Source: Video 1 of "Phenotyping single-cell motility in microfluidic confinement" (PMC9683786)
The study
The authors trap single motile algae in water-in-oil droplets held in shallow circular microwells, track each cell at high speed, and test how confinement, light and chemicals affect its swimming. They compare two species, the two-ciliated freshwater alga Chlamydomonas reinhardtii and an eight-ciliated marine alga.

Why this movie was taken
It is part of the basic description of Chlamydomonas (wild-type CC125) swimming without stimulation. Brightfield, no fluorescent marker; red light (610 nm long-pass filter) is used to avoid light responses. Four panels side by side, each a different arena with one cell: diameter 200, 120, 60 and 40 µm from left to right (number at top left of each panel). Magnification differs between panels: scale bars are 20, 20, 10 and 10 µm. Arenas are about 30 µm deep, so swimming is largely in the plane, viewed from above. Recorded at 500 frames per second; the printed clock runs from 0.000 to 29.954 s.

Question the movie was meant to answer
How does a single cell move and explore its arena, and does this depend on arena size?

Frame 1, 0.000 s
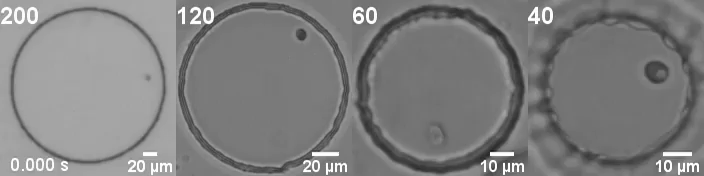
Each arena holds one *Chlamydomonas* cell, a walled body roughly 8-10 µm across, driven by two cilia at its anterior end. From other work, dynein motors bend these cilia about 50 times a second in a breaststroke that pulls the cell forward at around 100 µm/s. A slight out-of-plane component rolls the body about its long axis, giving a helical path that lets the eyespot scan for light. At this scale viscosity dominates, so a cell stops almost at once when its cilia stop, and any displacement will report ciliary activity. Red light drives the channelrhodopsin photoreceptors only weakly, so turns should mostly reflect the cell's own beat changes and its contacts with the wall.

The arenas shrink from about twenty body lengths across to about four, testing whether the boundary takes over from spontaneous steering. All four cells now lie off-centre, with gaps to the wall of only several micrometres in the three smaller arenas and nearer 20 µm in the largest. One frame cannot show wall-following or even swimming, and the cilia are not resolved. The cell in the 60 µm arena looks pale, probably because it sits at a different depth, since 30 µm leaves room to swim vertically.

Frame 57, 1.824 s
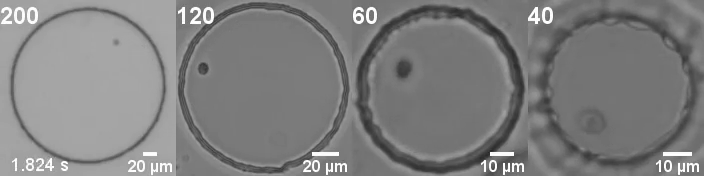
All four cells are swimming, since viscosity would stop them almost at once without ciliary beating. The clearest wall-following is in the 120 µm arena, where the cell travels anticlockwise through nearly a third of a circle and its centre stays about 11 µm from the boundary. Its cilia are probably within reach of the wall, so repeated contact could turn it along the curve. The cell in the 200 µm arena also moves anticlockwise but in scalloped steps 11-36 µm from the boundary, mostly beyond ciliary reach, so the wall is not holding it.

The 60 µm cell circles clockwise and darkens from its pale start, supporting a change in depth. The 40 µm cell heads for the middle and between about 0.3 and 0.8 s nearly closes a clockwise loop some 6 µm across, while its sharp body blurs into a ring; a helical swimmer moving partly vertically would project this way, though a tight turn would too. It then reaches the wall and follows it clockwise. Projected speeds are typically about 30 µm/s in the two smallest arenas and 50-55 µm/s in the two largest, well below the 100 µm/s I quoted; vertical motion hides some of the path. Opposite directions argue against one shared bias, but each size has one cell.

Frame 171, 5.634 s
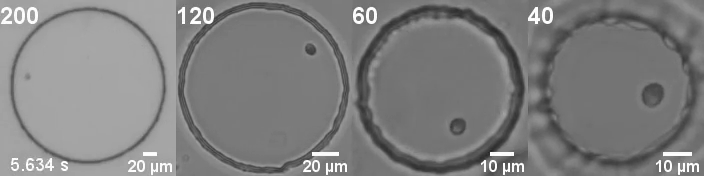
The cells in the three smaller arenas now each circulate through well over half a turn without reversing, so the boundary probably repeatedly redirects their swimming. The 120 µm cell continues anticlockwise at about 50 µm/s, its centre mostly 10-17 µm from the wall. The 60 µm cell continues clockwise less smoothly: it comes close enough for its body to touch, peels inward, approaches again and leaves. That fits repeated collisions, with the cilia probably pushing off and turning the body. The 40 µm cell circles clockwise as an out-of-focus ring, then sharpens as it moves inward, so it was probably following the edge near the roof or floor. It advances in pulses, nearly stopping and then reaching about 40 µm/s roughly once a second. Other work gives a body roll of 1-2 Hz (PMC7617974), so each pause may be a phase of the roll that turns the cell out of the plane or its cilia into a surface. Projected paths in the two smallest arenas average only about 20 µm/s.

The 200 µm cell swims about a third of a lap anticlockwise, weaving roughly 13-42 µm from the wall at mostly 45-90 µm/s, then lingers from about 4.4 s near the wall, with little net displacement. It may be reorienting, beating less or swimming vertically; the unresolved cilia cannot decide.

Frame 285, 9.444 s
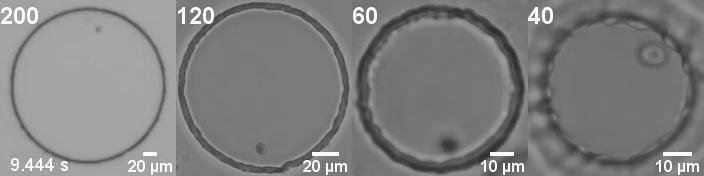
All four cells keep swimming, but their circulation is not a fixed handedness. The 60 µm cell reverses: it goes clockwise along the wall, makes only several micrometres of net progress between about 6.9 and 8.8 s, then runs back anticlockwise at about 30 µm/s. It stays dark and blurred near the edge, so it is probably pressed toward the floor or roof where side wall and flat surface meet. Repeated ciliary contact there could trap it until a changed beat or a collision turns it.

The 120 µm cell completes nearly two-thirds of a lap anticlockwise at about 50 µm/s, weaving 8-15 µm from the wall, which fits repeated glancing contacts. The 40 µm cell makes most of a clockwise lap, largely as a defocused ring, at about 20 µm/s in projection.

The 200 µm cell leaves its lingering site, now heading clockwise, opposite to its first arc. Mostly 20-40 µm from the wall, beyond ciliary reach, it is probably steering itself.

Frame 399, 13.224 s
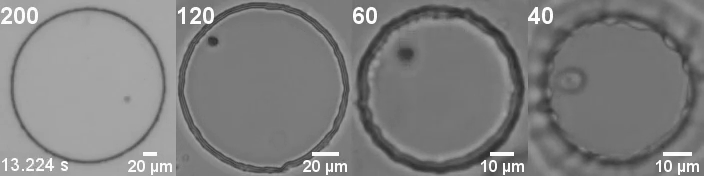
All four cells keep the direction each had at 9.4 s, so handedness persists between rare reversals. The 60 µm cell's reversal has held: it covers about 60% of an anticlockwise lap in bouts. At 10.1 s it breaks off from the wall, jumps about 10 µm inward and slightly clockwise within 0.2 s, then curves back to the boundary by 10.7 s having gained only about 6 µm, and moves on at about 40 µm/s. Ciliary contact probably knocks it off and turns it, but does not set a permanent direction. By 11.95 s its oval body is sharp, then blurs again, so it was not held against one flat surface throughout, as I suggested.

The 120 µm cell makes nearly two-thirds of a lap anticlockwise at about 50 µm/s, changing between dark and pale as it probably shifts depth. The 40 µm cell covers a similar clockwise arc, always as a defocused ring, consistent with following the roof or floor, and nearly stalls in projection after 12.6 s.

The 200 µm cell travels clockwise and at about 10.2-10.4 s comes within some 7 µm of the wall, close enough for its cilia and nearly its body to touch. It is deflected inward without reversing, runs on mostly 15-30 µm from the wall, then peels inward to about 45 µm. The wall therefore bends this cell's path at least briefly, while its own curved swimming probably supplies the rest.

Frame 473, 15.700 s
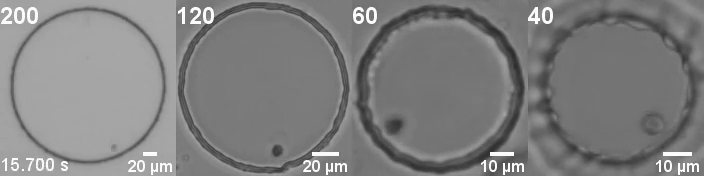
The cell in the 40 µm arena reverses, so the smallest space does not fix handedness either. After the near-stall noted earlier, it edges a further 4 µm or so clockwise, then turns at about 13.5 s and circulates anticlockwise through nearly half a lap, still in pulses that swing between near-stops and 35-45 µm/s. Its ring image persists through the turn, so it probably stays near one flat surface. A pause precedes this reversal, as in the 60 µm cell, but this cell has paused about once a second since early on and usually resumed the same way. A pause therefore gives an opportunity to turn, perhaps while contact or a beat change reorients the body, rather than causing a reversal.

The 60 µm cell makes brief contact with the wall, slides along it at about 30 µm/s, peels off, then returns and slows to below 10 µm/s; contact therefore does not always slow it. The 120 µm cell, still anticlockwise, cuts inward to about 22 µm from the wall before rejoining it. The 200 µm cell zigzags outward, twice stepping back inward, and ends about 13 µm from the wall, probably coming within ciliary reach.

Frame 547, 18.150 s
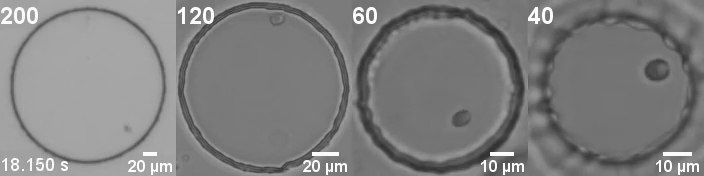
The cells in three arenas leave the wall and cross open fluid, so the boundary guides *Chlamydomonas* without capturing it. The 120 µm cell cuts through the centre at about 45-60 µm/s, reaches the opposite side and follows it clockwise, ending its long anticlockwise run. An oblique approach to a curved wall could set the new direction.

The 200 µm cell comes within about 11 µm of the wall, peels inward, slows between 16.9 and 17.3 s and heads back anticlockwise. It turns nearly 50 µm from the wall, beyond ciliary reach, so a spontaneous change in beat probably reorients it.

The 40 µm cell meets the wall, then loops through the interior at about 20-45 µm/s. It passes from sharp disc to bright-centred ring and back, so it is changing depth rather than staying at one flat surface. Its paler pole, probably the anterior outside the cup-shaped chloroplast, leads its final run. The 60 µm cell almost stalls against the wall until 16.5 s, then escapes inward, still anticlockwise.

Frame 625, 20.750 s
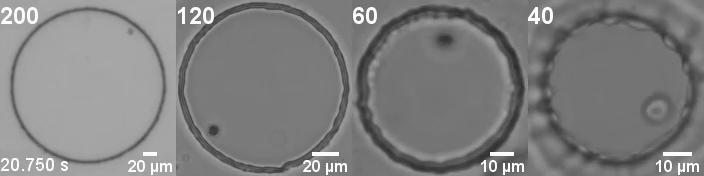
The cells in the two largest arenas keep using both wall and interior. The 120 µm cell's clockwise run proves brief: it leaves the wall, crosses through the centre at about 50-60 µm/s, meets the opposite wall nearly head-on and slows to roughly 10 µm/s, its centre some 10 µm away. Its cilia are probably pushing against the boundary before the body can turn. The 200 µm cell swims anticlockwise at about 60 µm/s, coming within 10 µm of the wall, swinging inward to 30 µm and returning, so a near encounter deflects it without stopping it.

The 60 µm cell leads with its paler, probably anterior pole, which tilts toward the wall as it glides past; it then defocuses and backs off about 5 µm before continuing anticlockwise. Turning out of the plane probably frees it.

The 40 µm cell reverses twice: a short clockwise drift, an anticlockwise arc, then from about 19.9 s a quarter-lap clockwise at about 30 µm/s, so its reversals are no longer rare.

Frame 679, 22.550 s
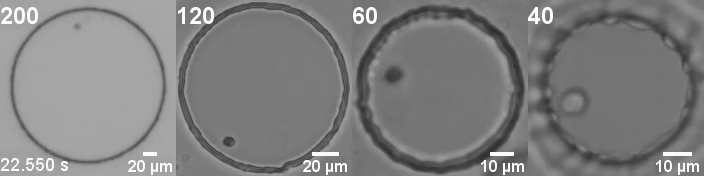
Three of the four cells change direction, so turning happens both against the wall and away from it. The 120 µm cell stays near its head-on encounter site for over a second, edging only about 6 µm clockwise, then turns and leaves anticlockwise at about 50 µm/s after 22.2 s. Its centre stays about 11 µm from the boundary, so its cilia probably pushed at the wall until the body turned enough to swim along it.

The 60 µm cell goes anticlockwise at 30-40 µm/s, slows to about 15-20 µm/s at the wall until its body almost touches, then by 22.55 s has backtracked about 11 µm clockwise and come into sharper focus. This again suggests that it turns partly out of the plane.

The 200 µm cell swims anticlockwise at about 60 µm/s, slows and doubles back about 20 µm from the wall, probably beyond ciliary reach, which favours a spontaneous beat change. The 40 µm cell alone keeps its direction, covering over a third of a clockwise lap in bursts of 10-40 µm/s.

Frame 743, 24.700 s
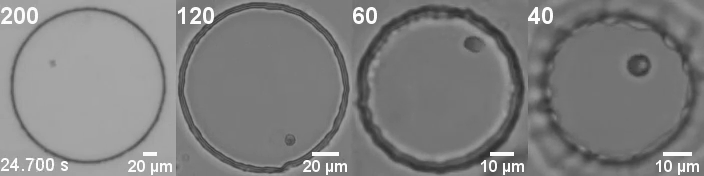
The 60 µm cell turns in open fluid: it swims more than 15 µm inward from the wall at nearly 40 µm/s, almost stops at about 23.3 s more than 15 µm from any side wall, and leaves on a sharply different heading. There its body looks round and bright-centred, as if end-on, so it probably pitches toward the roof or floor while turning. It then passes near the centre at about 30 µm/s, moving clockwise. Its dark cup, probably the chloroplast, opens forward, supporting the pale pole as the ciliated anterior. It slows to 15-20 µm/s nearing the far wall.

The 200 µm cell's doubling back was brief: it resumes anticlockwise, passes about 10 µm from the wall and peels inward at nearly 60 µm/s. The 120 µm cell runs anticlockwise at 50-60 µm/s, then at about 23.4 s drops to some 20 µm/s while still about 10 µm from the wall, and creeps inward to 16 µm, slower still after 24 s. Contact may have started this slowing, but not sustained it out there. Before its head-on encounter at 20.35 s this cell almost never swam that slowly, so its beat has probably changed.

The 40 µm cell continues clockwise, backtracks about 3 µm, then sharpens and turns inward, probably leaving one flat surface.

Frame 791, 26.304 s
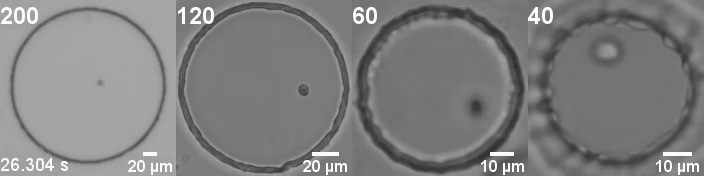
The 40 and 60 µm cells turn near the wall while changing depth, so the roof and floor probably help redirect them. The 40 µm cell drifts outward, becomes a bright-centred ring about 6 µm from the wall by 25.5 s, and reverses to anticlockwise at up to 35 µm/s. Contact probably reoriented it in under half a second, so a long stall need not come right before a reversal. The 60 µm cell nears the wall paler pole first, slows to about 8 µm/s, and its oval body turns round, as if end-on. It then blurs and leaves clockwise at about 35 µm/s, probably having pitched and swum vertically.

The larger arenas show the wall is not needed for a speed change. The 120 µm cell leaves its stall anticlockwise at 45-50 µm/s, then nearly stops again about 30 µm from the wall, sharpening as it does; vertical swimming or a beat change could explain this. The 200 µm cell slows to 25-30 µm/s and shifts heading far from the wall, then crosses near the centre at about 50 µm/s.

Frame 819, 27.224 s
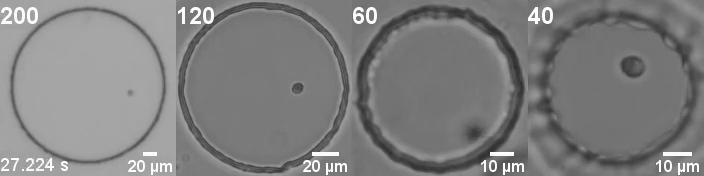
The cell in the 40 µm arena again traces the kind of loop expected from helical swimming. Between 26.3 and 26.9 s it swims inward, sideways, outward and back across, closing an anticlockwise loop roughly 8 µm across in open fluid, while its defocused ring resolves into a sharp body. Its loop in the first second went clockwise as the sharp body became a ring. A helix of fixed handedness, swum up once and down once, would reverse its projected rotation in just this way, and the half-second loop fits the 1-2 Hz roll known from other work (PMC7617974). A tight turn driven by unequal ciliary beats would also fit, and two loops cannot settle it. It then departs clockwise at just over 50 µm/s, paler pole leading, so its anticlockwise run was brief.

The 120 µm cell creeps only about 5 µm, about 30 µm from the wall, yet stays sharp, so sustained vertical swimming no longer explains its stall; a changed ciliary beat is more likely. The 60 µm cell wavers, still defocused, then makes slow net progress clockwise near the wall. The 200 µm cell crosses open fluid toward the far wall at about 45-50 µm/s, its path curving gently.

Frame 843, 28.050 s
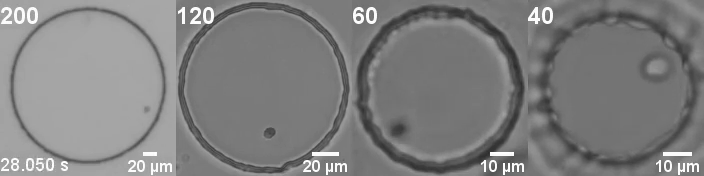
The 120 µm cell's stall in open fluid ends in a run on a new heading, so the pause was a reversible motor state, not damage. From about 30 µm/s it speeds up to 50-60 µm/s, now clockwise though it arrived anticlockwise. It pales and darkens on the way, probably from bobbing in depth or body roll. Since this began over 30 µm from the wall, a spontaneous change in ciliary beat is the likeliest cause.

The 40 µm cell reverses again, about 8 µm from the wall, within ciliary reach. It slows to roughly 15 µm/s, then heads back anticlockwise after 27.8 s while its sharp disc becomes a bright-centred ring, so it turns while changing depth.

The 60 µm cell does not hug the curve: it swims a nearly straight chord clockwise at 35-40 µm/s, up to 14 µm inward, then nears the wall again. The 200 µm cell bends clockwise and slows to about 25 µm/s still 17 µm from the wall, possibly before contact.

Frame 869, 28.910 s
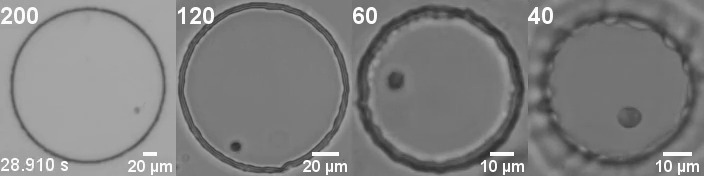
The cell near the wall in the 60 µm arena pauses, reorients and accelerates again. Until about 28.35 s it gains no ground, backing inward 2 µm or so while its blurred oval body swings its long axis around, then it runs clockwise at 45-50 µm/s. Its cilia probably pushed on the boundary until the body aligned with the curve. It then peels inward, slower and sharper, so it is probably changing depth too.

The 120 µm cell drops from nearly 60 to about 20 µm/s once 14 µm from the wall and creeps on clockwise, consistent with ciliary contact. The 40 µm cell's latest anticlockwise run was brief: after moving outward it goes clockwise at nearly 50 µm/s, almost stalls for a quarter-second, then leaves inward at 40-45 µm/s as its ring sharpens into a disc, probably leaving one flat surface.

The 200 µm cell hooks back anticlockwise about 10 µm, then heads inward at 25 µm/s. It turns roughly 17-20 µm from the wall, at the edge of ciliary reach, favouring its own steering.

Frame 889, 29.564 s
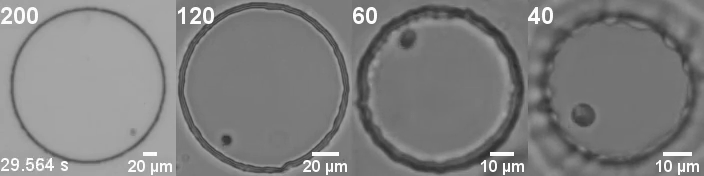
The 40 µm cell pauses and leaves again without reversing, so a stall near the boundary opens a chance to turn but does not dictate one. It swims clockwise at about 45 µm/s, then slows after 29.15 s to roughly 10 µm/s, its centre 7-9 µm from the wall, within ciliary reach, as its image fades to a faint outline. By 29.42 s it is dark and sharp again, and it resumes clockwise at about 30 µm/s, paler pole leading. The fading and recovery suggest that it pitched or shifted in depth while paused, so some swimming was probably hidden from the projection.

The 60 µm cell glides clockwise at 30-35 µm/s with its oval body along its path, then slows to about 20 µm/s as it closes on the wall. The 120 µm cell keeps creeping clockwise at about 15 µm/s, its centre still some 10-13 µm from the wall, consistent with ciliary drag or a weaker beat.

The 200 µm cell's inward turn was brief: about 30 µm from the wall it turns clockwise, then approaches the boundary at about 50 µm/s. That onset, beyond ciliary reach, again favours self-steering.

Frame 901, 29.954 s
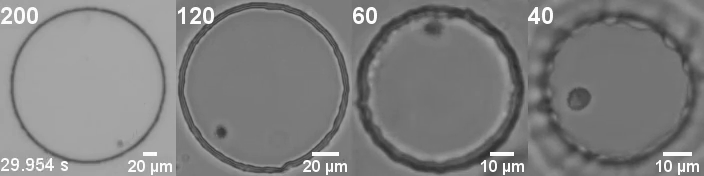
The cell in the 60 µm arena shows how an oblique encounter becomes wall-following. Its oval body first angles into the wall at about 20 µm/s; its long axis then swings parallel to the boundary, and it speeds up clockwise to about 30 µm/s, nearly touching and more blurred. Its cilia probably pushed on the wall until the body aligned.

The 200 µm cell does much the same with its centre 10-15 µm away: its heading bends along the wall clockwise, averaging nearly 60 µm/s without stalling. The 120 µm cell still creeps clockwise at under 20 µm/s on average, edging inward. The 40 µm cell swims clockwise at about 35 µm/s for 0.2 s, then nearly stops close to the wall, still sharp, so not every stall involves pitching out of focus.

Over the 30 s, walls redirected all four cells but held none. Median projected speed was about 55, 47, 24 and 22 µm/s from the largest arena to the smallest. Sizeable reversals in angle were commonest in the smallest arena, about eight against three or four elsewhere, but a short backtrack there covers a large angle. Counted by distance along the wall, the 200 µm cell turned back at least as often, so no size effect on turning is established.

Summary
Each arena holds one *Chlamydomonas* whose two anterior cilia (unresolved here) are known to pull it forward. Viscosity stops a non-beating cell almost at once, so sustained displacement reports ciliary work. All four cells swam for 30 s, with projected runs mostly at 20-65 µm/s interrupted by near-stalls; depth changes hide some motion.

The 120 µm cell followed the wall anticlockwise until about 16 s, crossed the centre twice, met the wall nearly head-on at 20.35 s, and from then on alternated runs with long slow spells, including a stall in open fluid at 26-27 s. The 60 µm cell circled clockwise, reversed near 8.6 s, backtracked at 22.2 s, and after an open-fluid turn at 23.3 s went clockwise to the end. The 40 µm cell circled clockwise until about 13.5 s, reversed several times, and was mainly clockwise again after 19.8 s, shifting between sharp disc and defocused ring. The 200 µm cell mixed wall-side arcs with interior crossings and turned repeatedly beyond probable ciliary reach. Walls therefore redirected cells, probably through ciliary contact, while spontaneous beat changes probably supplied other turns.

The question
The movie answers this partly. It clearly shows how a cell explores: it runs along or near the wall, pauses, turns and sometimes crosses the interior. Each cell spent about 70-80% of the time in the outer half of its accessible area, where random positions would give 50%. Wall-following is clearest in the 120 µm arena from 0 to 13.2 s; crossings and open-fluid turns appear in the 120 and 200 µm arenas from 16 to 28 s, and the 27.224 s frame catches the 120 µm cell stalled far from the wall.

Dependence on size is suggested by speed: median projected speed was about 55, 47, 24 and 22 µm/s from the largest arena to the smallest, perhaps through more frequent contacts and more swimming out of the plane. Reversals rank differently by angle and by distance, so they show no clear trend. One cell per size prevents a firm conclusion; another recording of a single cell in a 120 µm arena, under white light, shows median speeds of 90-160 µm/s, so individuals and conditions differ greatly. Hidden vertical motion and uncertain scale add doubt: the scale bar makes the 40 µm arena nearer 47 µm.

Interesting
1. The 120 µm cell was slower than 25 µm/s for only about 1% of the time before its head-on wall encounter at 20.35 s, but about 65% afterwards, sometimes 30 µm from the wall, with runs at 50-60 µm/s between. This looks like a lasting, reversible change in ciliary beat. Other work links irregular beating in confined cells to a calcium-mediated mechanical shock response (PMC8758135). The change is clear; one coincidence does not prove the collision caused it. Imaging cilia and calcium through many collisions could test it.

2. The 40 µm cell moved in pulses, from near-stop to about 40 µm/s roughly every 0.8 s, and traced small loops with opposite rotation as it went into and out of focus (0.3-0.8 and 26.3-26.9 s). The rate matches the 1-2 Hz body roll of helical swimming (PMC7617974). Roll may carry the cell out of the plane or its cilia into a surface each turn. The rhythm is clear, though irregular; its cause is uncertain. Three-dimensional tracking that follows the eyespot would test it.

3. Circling direction persisted for many seconds, yet every cell used both directions. Wall contact may preserve whichever direction the approach sets, without fixed chirality, and turns often came with defocus or a round, apparently end-on body (60 µm cell, 23.3 and 25-26 s), suggesting pitching toward the roof or floor. I am moderately sure of the pattern, less of the mechanism. Many cells per size, and mutants with altered ciliary beating, could separate contact from intrinsic steering.

